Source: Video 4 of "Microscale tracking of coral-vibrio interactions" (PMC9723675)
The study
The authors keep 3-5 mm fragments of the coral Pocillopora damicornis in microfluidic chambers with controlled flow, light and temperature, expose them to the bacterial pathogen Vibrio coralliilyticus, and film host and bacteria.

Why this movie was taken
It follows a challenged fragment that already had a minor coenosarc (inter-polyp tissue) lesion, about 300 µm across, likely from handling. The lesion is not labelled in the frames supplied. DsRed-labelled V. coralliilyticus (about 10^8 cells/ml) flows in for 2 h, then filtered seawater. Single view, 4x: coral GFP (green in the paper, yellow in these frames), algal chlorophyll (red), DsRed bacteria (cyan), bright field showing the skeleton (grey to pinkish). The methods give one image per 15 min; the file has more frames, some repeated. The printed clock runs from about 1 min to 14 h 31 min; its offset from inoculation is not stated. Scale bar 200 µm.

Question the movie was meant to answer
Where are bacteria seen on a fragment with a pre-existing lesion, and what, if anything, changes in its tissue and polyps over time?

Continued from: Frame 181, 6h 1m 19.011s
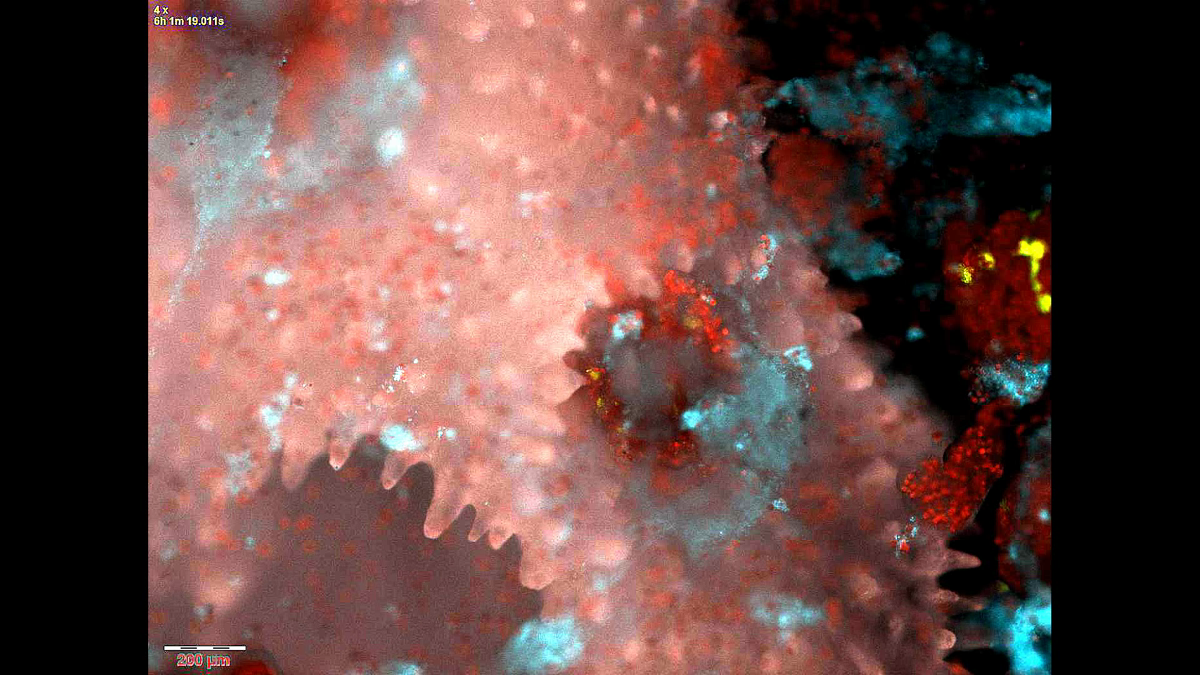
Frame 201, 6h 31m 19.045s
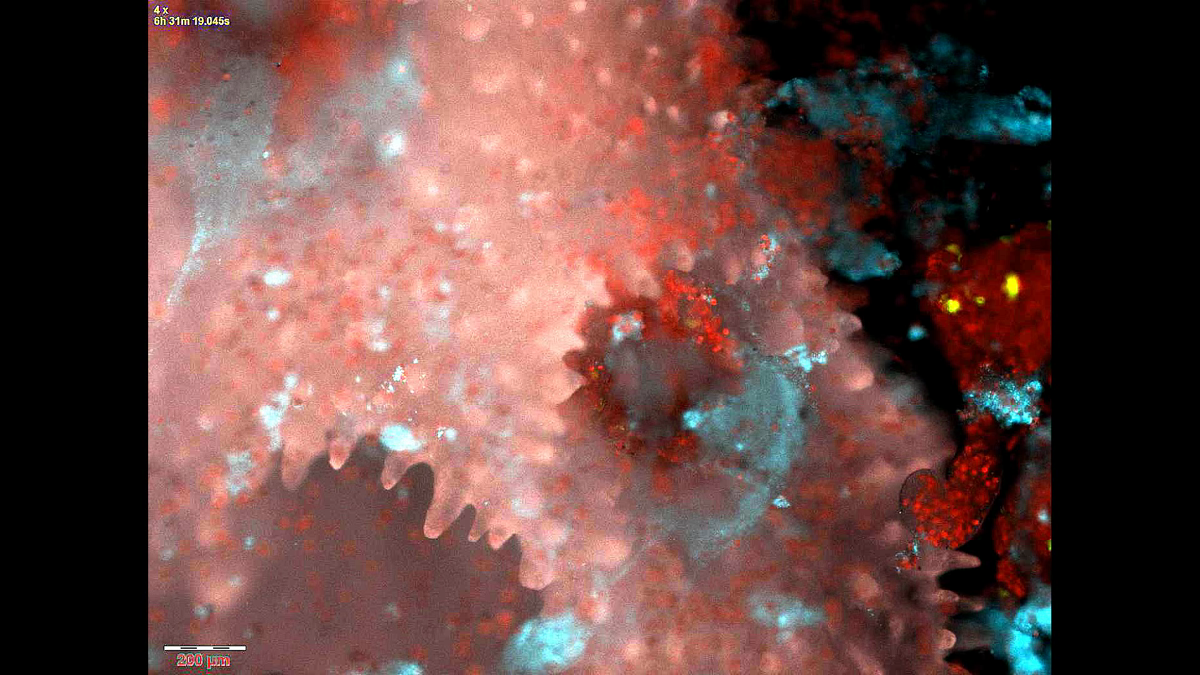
The detaching tissue at the fragment's edge still behaves like living, closed tissue. By 6h 16m the lobed body has raised a smooth, nearly clear bulge on its skeleton-facing side, and by 6h 31m a thin continuous outline encloses both the bulge and the algal clusters. Fluid probably separates the outer epithelium from the algae-bearing gastrodermis, through either healing and inflation or swelling of injured tissue. This corrects my suggestion that its epithelium was failing: the knobbly contour was probably the algal layer, with the clear covering unseen.

The neighbouring mass in the seawater has broadened toward the fragment, and its GFP-rich tissue has changed from an elongated bar to separate spots, consistent with contraction or turning. DsRed aggregates remain between the two pieces.

The middle polyp has lost most of its last GFP traces, while its bacterial veil has sharpened into a crescent along the outer flank, which looks more like mucus being gathered than bacterial growth. A separate, stationary DsRed spot in the water beside the fragment has enlarged by nearly half since 6h 1m, so some attached *Vibrio* may be multiplying. The coenosarc remains lost, and the algae-rich tissue beyond the emptied cup has left view.

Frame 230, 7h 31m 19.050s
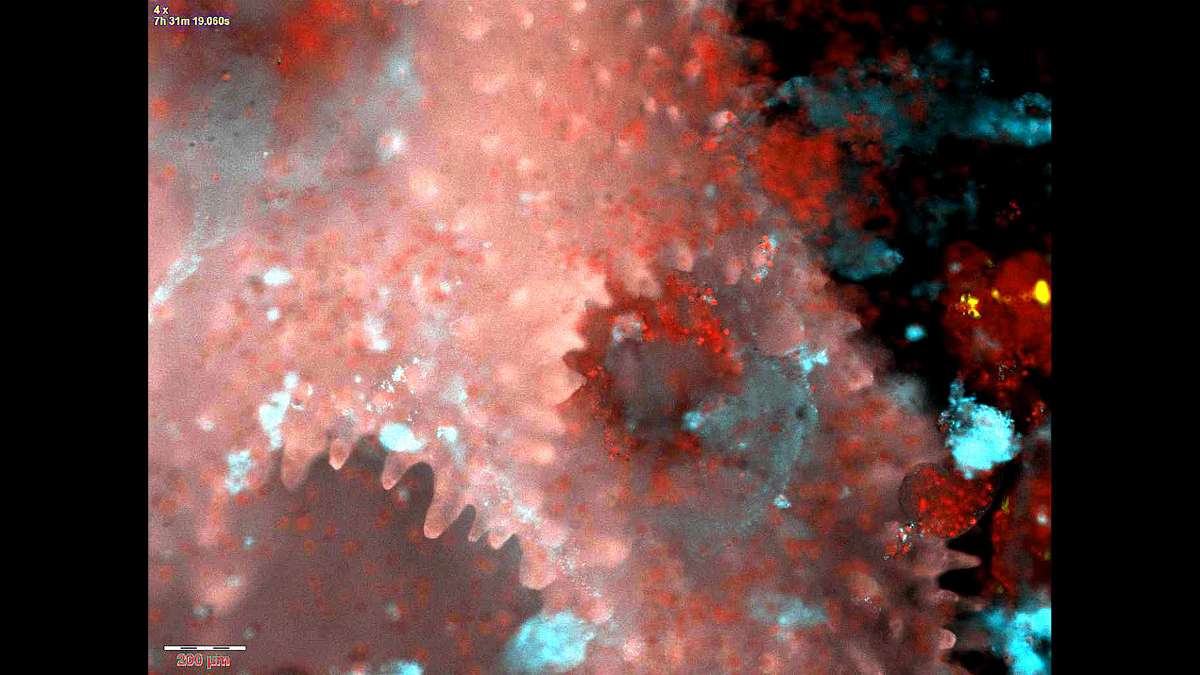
Attached *Vibrio* now appear to be increasing although the inflow is clean. A dense DsRed aggregate has formed at the fragment's edge by 6h 46m and grows from about 8,600 to 12,800 µm² by 7h 31m. A stationary spot in the water and fixed patches on the emptied cup's rim also enlarge. Gathering of mucus-bound cells can explain the aggregate's sudden appearance, but steady growth of isolated, fixed spots favours multiplication, perhaps fed by dying tissue.

The detaching edge tissue is rounding up, as wounded coral tissue often does when its epithelium contracts or seals. By 7h 16m the lobed body has shortened into a near-sphere, still within a smooth, clear outline, and its neck toward the outer mass is no longer visible. It may have separated, although the aggregate now covers that gap. The outer mass has shifted some 40–70 µm farther out, its GFP patches stretched apart but linked by a thin strand, so its oral tissue still holds together. Loose algae-like specks appear beyond it by 7h 31m, perhaps shed symbionts.

Fine particles now trail along the emptied cup's rim, while the middle polyp's bacterial crescent fades, suggesting continued redistribution. That polyp remains granular.

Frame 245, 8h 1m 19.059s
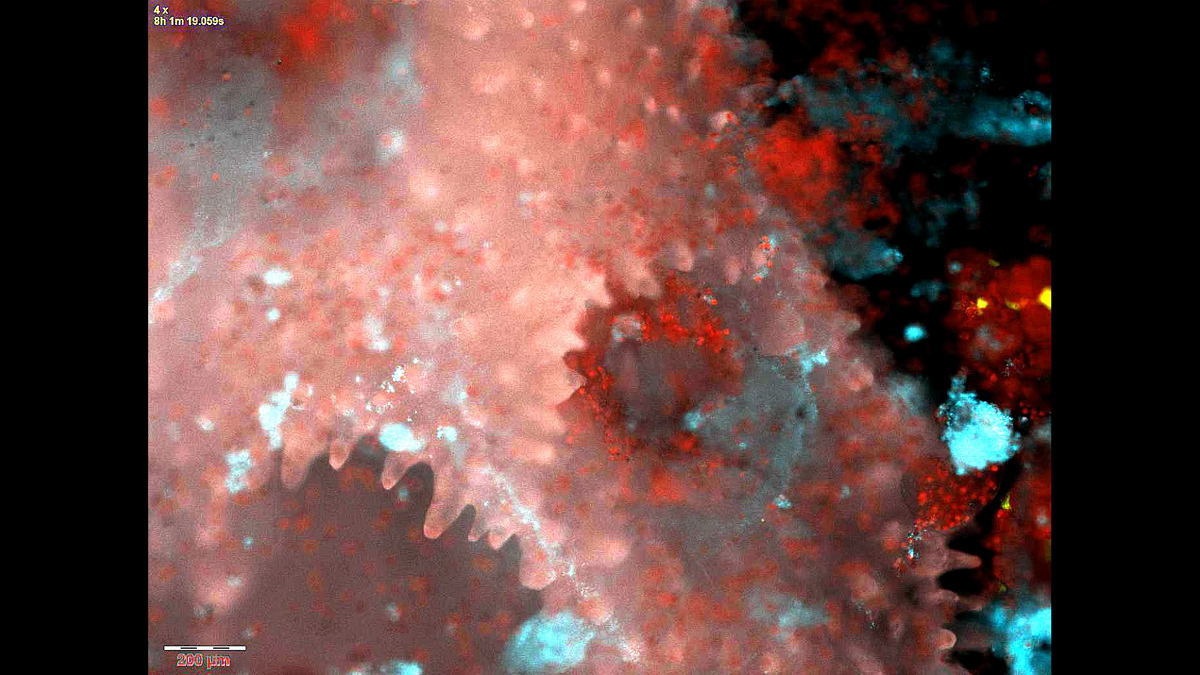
The rounded tissue at the fragment's edge still has a covering. At 8h 1m its clear margin is faint on the skeleton-facing side, but a thin, smooth rim still bounds the algae on the seaward side. Inside, the algae stand out as separate granules, so the gastrodermis that holds them is probably loosening while the outer epithelium stays closed. Algae and DsRed particles trail from its skeleton-facing side, which may be shed cells. Healing and injury swelling both remain possible. The adjoining DsRed aggregate has enlarged only slightly, so contact alone does not show invasion.

The outer mass still holds its oral tissue together, but its inner GFP patch has shrunk and its outer one has moved farther out.

The stationary DsRed spot in the water has enlarged by about 30% in half an hour without moving, which again suggests growth of attached *Vibrio* where no tissue or mucus flow feeds it visibly. Along the emptied cup's rim, scattered particles have joined into a clearer DsRed-bearing strand, consistent with mucus gathering bacteria. The middle polyp remains granular under a persistent veil, and the skeleton between the polyps stays without living coenosarc that can be recognised.

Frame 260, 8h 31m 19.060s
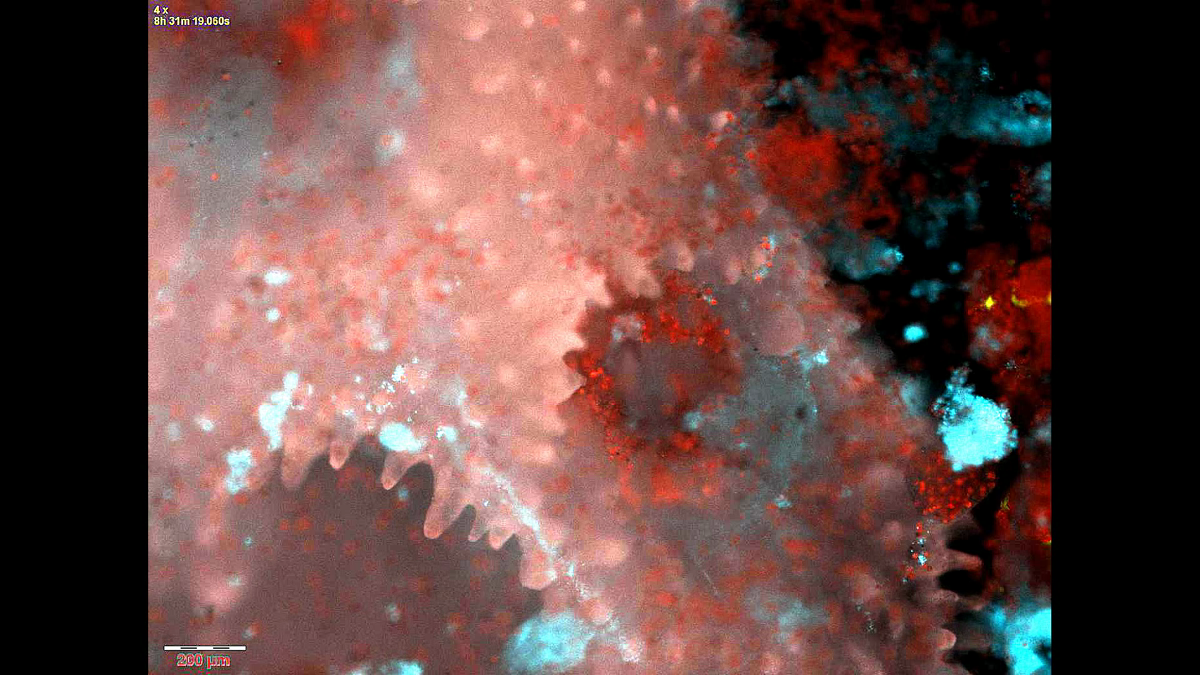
The detaching tissue at the fragment's edge is still rearranging as intact pieces. The outer mass has withdrawn some 40 µm from the aggregate side. By 8h 16m its large outer GFP patch has given way to a thin arc over smooth, dense chlorophyll, probably because the oral tissue turned or contracted, though part may have left view. Algae-like specks and DsRed particles gather beyond it, perhaps shed symbionts and mucus-bound bacteria.

The inner body has become more compact, with a smooth lower margin around its granular algae, so its thin covering persists at least there. Algae and DsRed specks trail from its skeleton-facing side, suggesting some shedding. The large aggregate beside it has levelled off, whereas the stationary DsRed spot in the water has enlarged by another fifth. Growth of *Vibrio* therefore seems to differ between sites.

Bacteria are also being moved: the strand along the emptied cup's rim is more continuous, while a streak beside the upper polyp fades by 8h 31m. The middle polyp remains granular, its veil still confined to one flank, and the coenosarc shows no recovery.

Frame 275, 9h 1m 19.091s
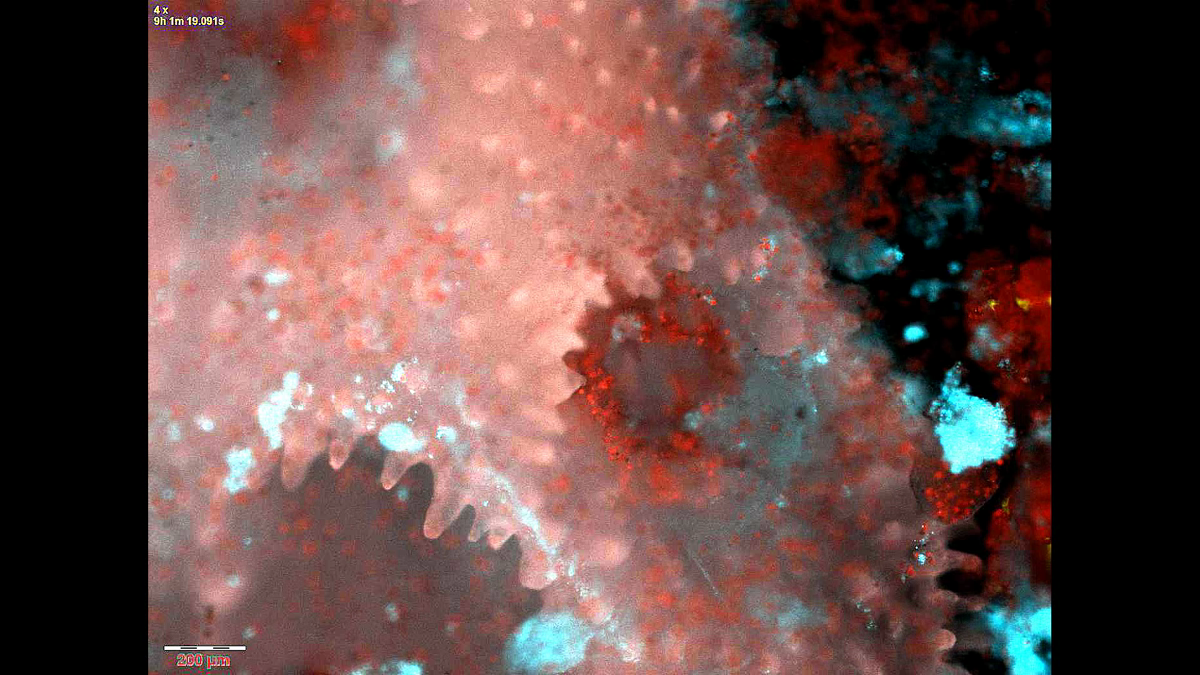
The detached tissue at the fragment's edge is still changing shape, whereas the attached remains have changed little. In the outer mass, the compact GFP patch on the side facing the fragment has become a thin, broken line by 8h 46m and stays so at 9h 1m, while its neighbour farther out remains bright. Oral tissue that is contracting, turning or beginning to fragment would all look like this, and chlorophyll around it remains dense, so wholesale loss of symbionts is not indicated.

In the inner body, the algae now stand farther apart and its lower margin is less even, which probably reflects loosening of the gastrodermis. A faint outline on its skeleton-facing side suggests some clear covering remains. The DsRed aggregate against it reaches about 15,700 µm², roughly 15% more than at 8h 31m, and the stationary spot nearby is only slightly larger, so any bacterial growth is slowing.

The lower end of the strand beside the emptied cup has faded, suggesting mucus-bound bacteria are being carried off. The middle polyp remains granular without visible GFP and its veil has not spread. Between the polyps, blurred algae stay in the same places, as shed cells resting on a surface would.

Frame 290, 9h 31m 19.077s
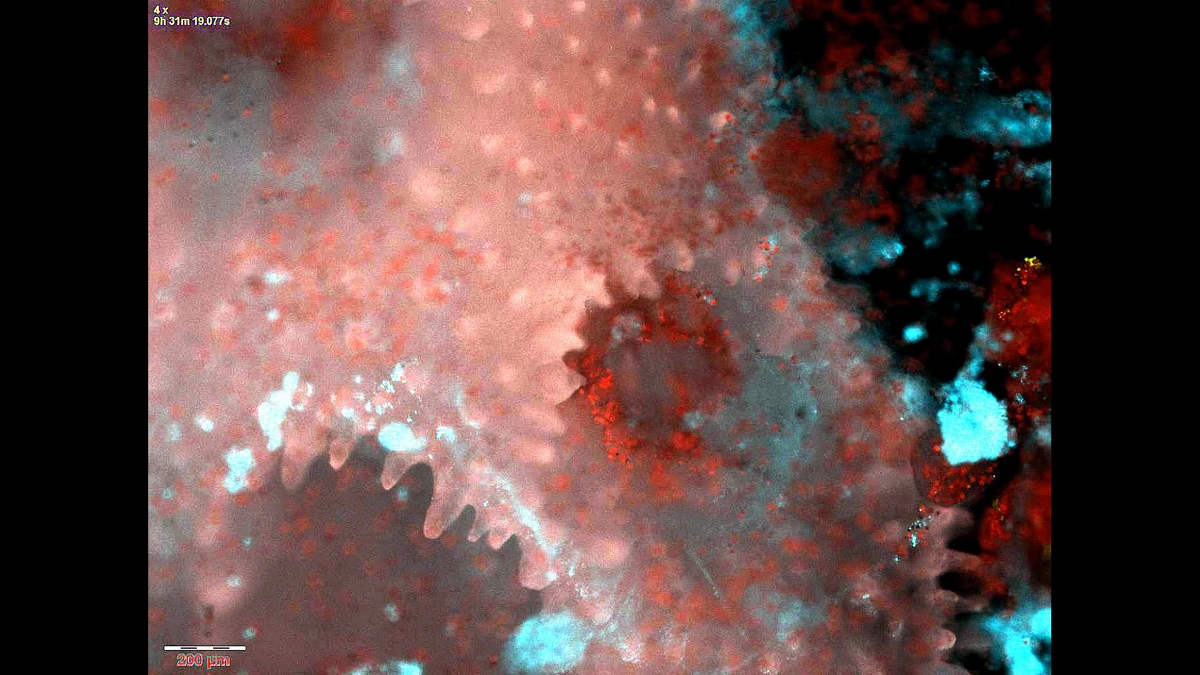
The detached tissue at the fragment's edge is now probably fragmenting in its outer mass, while the inner body keeps a covering. In the outer mass, the broken GFP line reduces to specks by 9h 16m and its bright neighbour dims. By 9h 31m a small GFP cluster stands at the upper margin and more of the algae appear as separate granules. Oral tissue is probably contracting or breaking into pieces, although rotation or a focus shift could expose a different part of it.

The inner body's algae lie against its lower side, and a smooth outline still bounds a clear space toward the skeleton.

The DsRed aggregate extends a strand to the outer mass by 9h 16m, and this persists. Mucus drawn out by flow or by moving tissue explains that better than growth, since the aggregate's body is slightly smaller than at 9h 1m. Along the fragment's margin beside the old lesion, however, a diffuse DsRed veil has spread to cover about half as much again. With no suspended bacteria arriving, this could be local growth or cells shed from elsewhere. A DsRed clump near the middle polyp's veil has dispersed by 9h 31m, while that polyp is otherwise little changed.

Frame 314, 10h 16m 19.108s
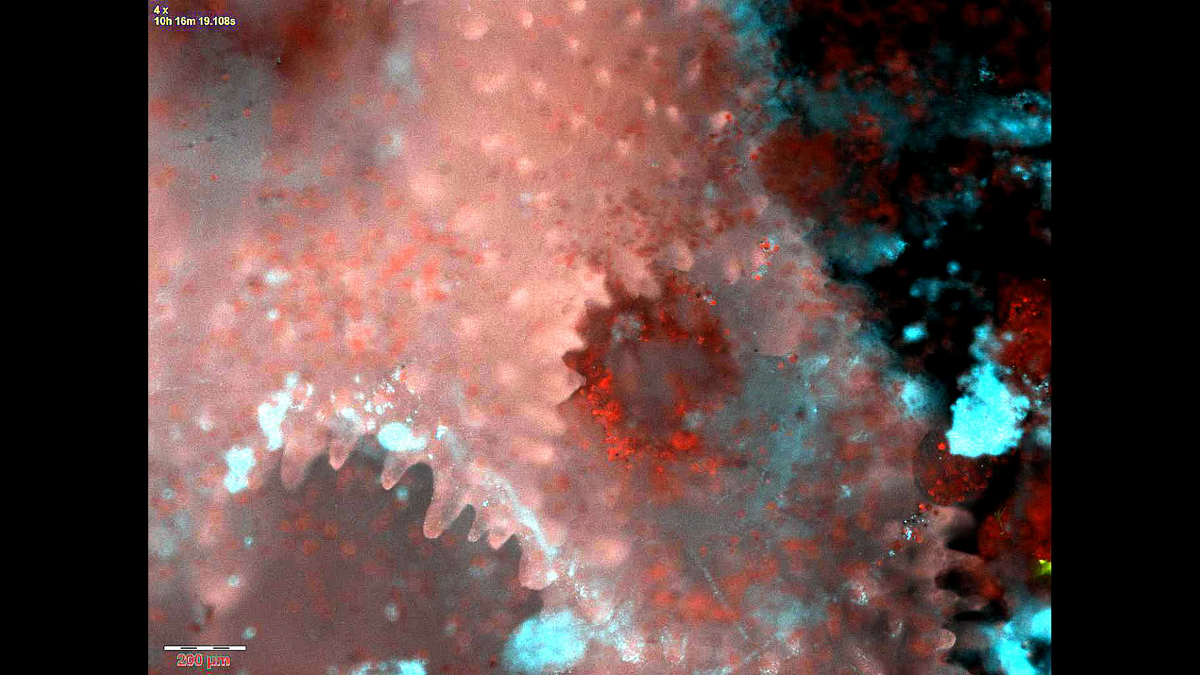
The detached tissue at the fragment's edge still holds together: the inner body has a nearly complete, circular clear outline by 10h 1m and keeps it at 10h 16m. Its algae now spread across more of the interior instead of lying along the lower side. Fluid probably still holds a continuous outer epithelium away from loosened gastrodermis, though a closed covering does not prove recovery.

In the outer mass, GFP specks at the upper margin fade while a compact patch appears at the lower outer edge, faint at 10h 1m and bright at 10h 16m. Turning or contraction explains this better than the steady fragmentation I favoured.

The DsRed aggregate has stretched, become lobed and shifted some 30 µm outward, uncovering part of the inner body. Its dense core has shrunk to about 12,500 µm², so mucus being pulled or loosened is likelier than growth. The stationary spot in the water and the patches on the emptied cup's rim have stopped enlarging, and the veil along the margin holds its extent, so attached *Vibrio* seem to have reached a plateau. The middle polyp and its veil change little, and the coenosarc has not returned.

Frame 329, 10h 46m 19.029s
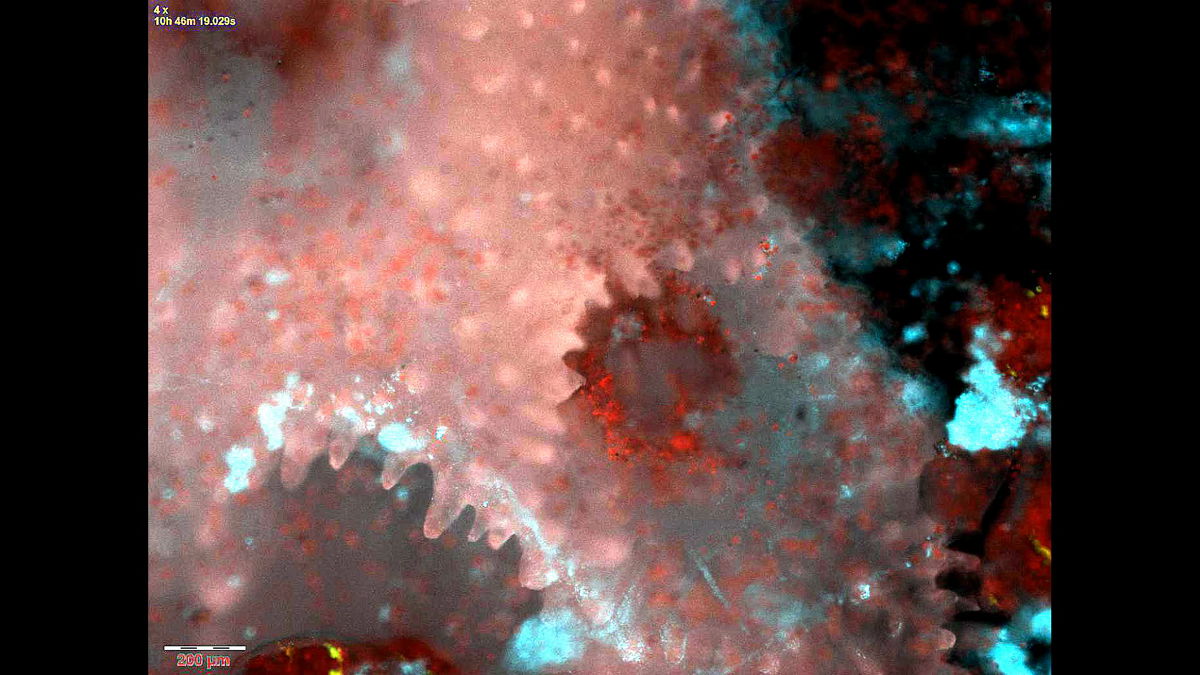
Polyp-like tissue has re-entered the emptied lower cup. By 10h 31m two rounded, algae-dense lobes, one about 400 µm across with a bright GFP centre and the other with its own GFP streak, have appeared at its outer side; by 10h 46m all but their upper margin has left view. Dense symbionts, organised GFP typical here of oral tissue, and a clear outline around the neighbouring lobe suggest that coral tissue can stay coherent after leaving the cup. This supports bail-out, and the lower polyp is a plausible source, although its origin is unknown. Cilia or flow could carry a free piece, but a polyp still anchored out of view could extend and withdraw as quickly.

At the fragment's edge, the inner body has lost its crisp circular outline and granular contrast, becoming broader and dimmer. Flattening, turning or defocus could explain this, so rupture remains unproven. The outer mass shows new GFP specks and an elongated patch, consistent with further turning or contraction.

DsRed deposits on the cup rim barely change despite the returning tissue, while the dense aggregate at the edge continues to shrink. The middle polyp stays granular, and the inter-polyp skeleton stays bare of recognisable coenosarc.

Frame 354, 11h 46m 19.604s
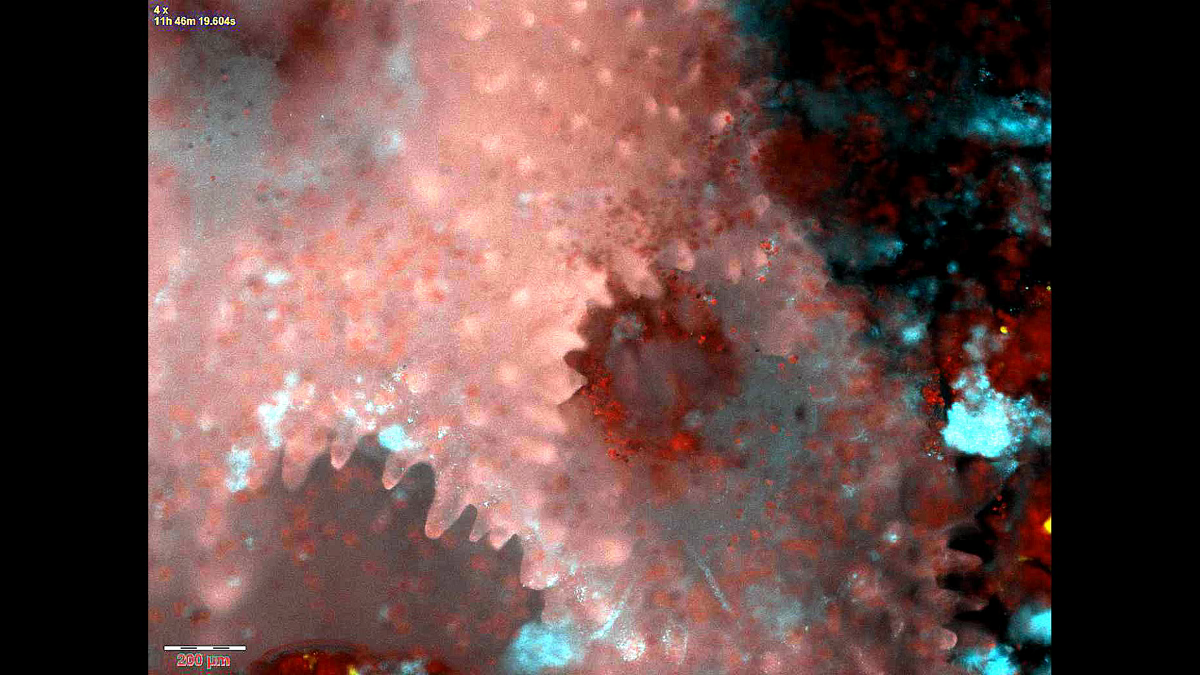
The tissue in the emptied lower cup still behaves like organised coral. By 11h 31m its rounded, algae-dense lobe has risen back into view with several bright GFP patches, and by 11h 46m it has sunk again to its upper margin. Two advances and retreats at the same place make a polyp anchored or trapped out of view likelier than a freely drifting piece, so this no longer strengthens the bail-out case.

The attached *Vibrio* are thinning at several sites. The veil along the margin beside the old lesion has lost about half its extent, patches on the emptied cup's rim have shrunk by nearly a third, and the strand there is nearly gone by 11h 31m. A chamber-bound deposit has not faded, so bleaching of DsRed is unlikely; cells are probably dispersing or being stripped away.

At the fragment's edge, hazy contours and algae spread outward from the margin, narrowing the gap to the DsRed aggregate. The whole fragment moved by about 30 µm at 11h 31m and returned, so mechanical disturbance may have freed tissue remnants; injured tissue could instead be swelling. By 11h 46m algae-like granules lie beside the aggregate, probably shed symbionts. The middle polyp remains granular.

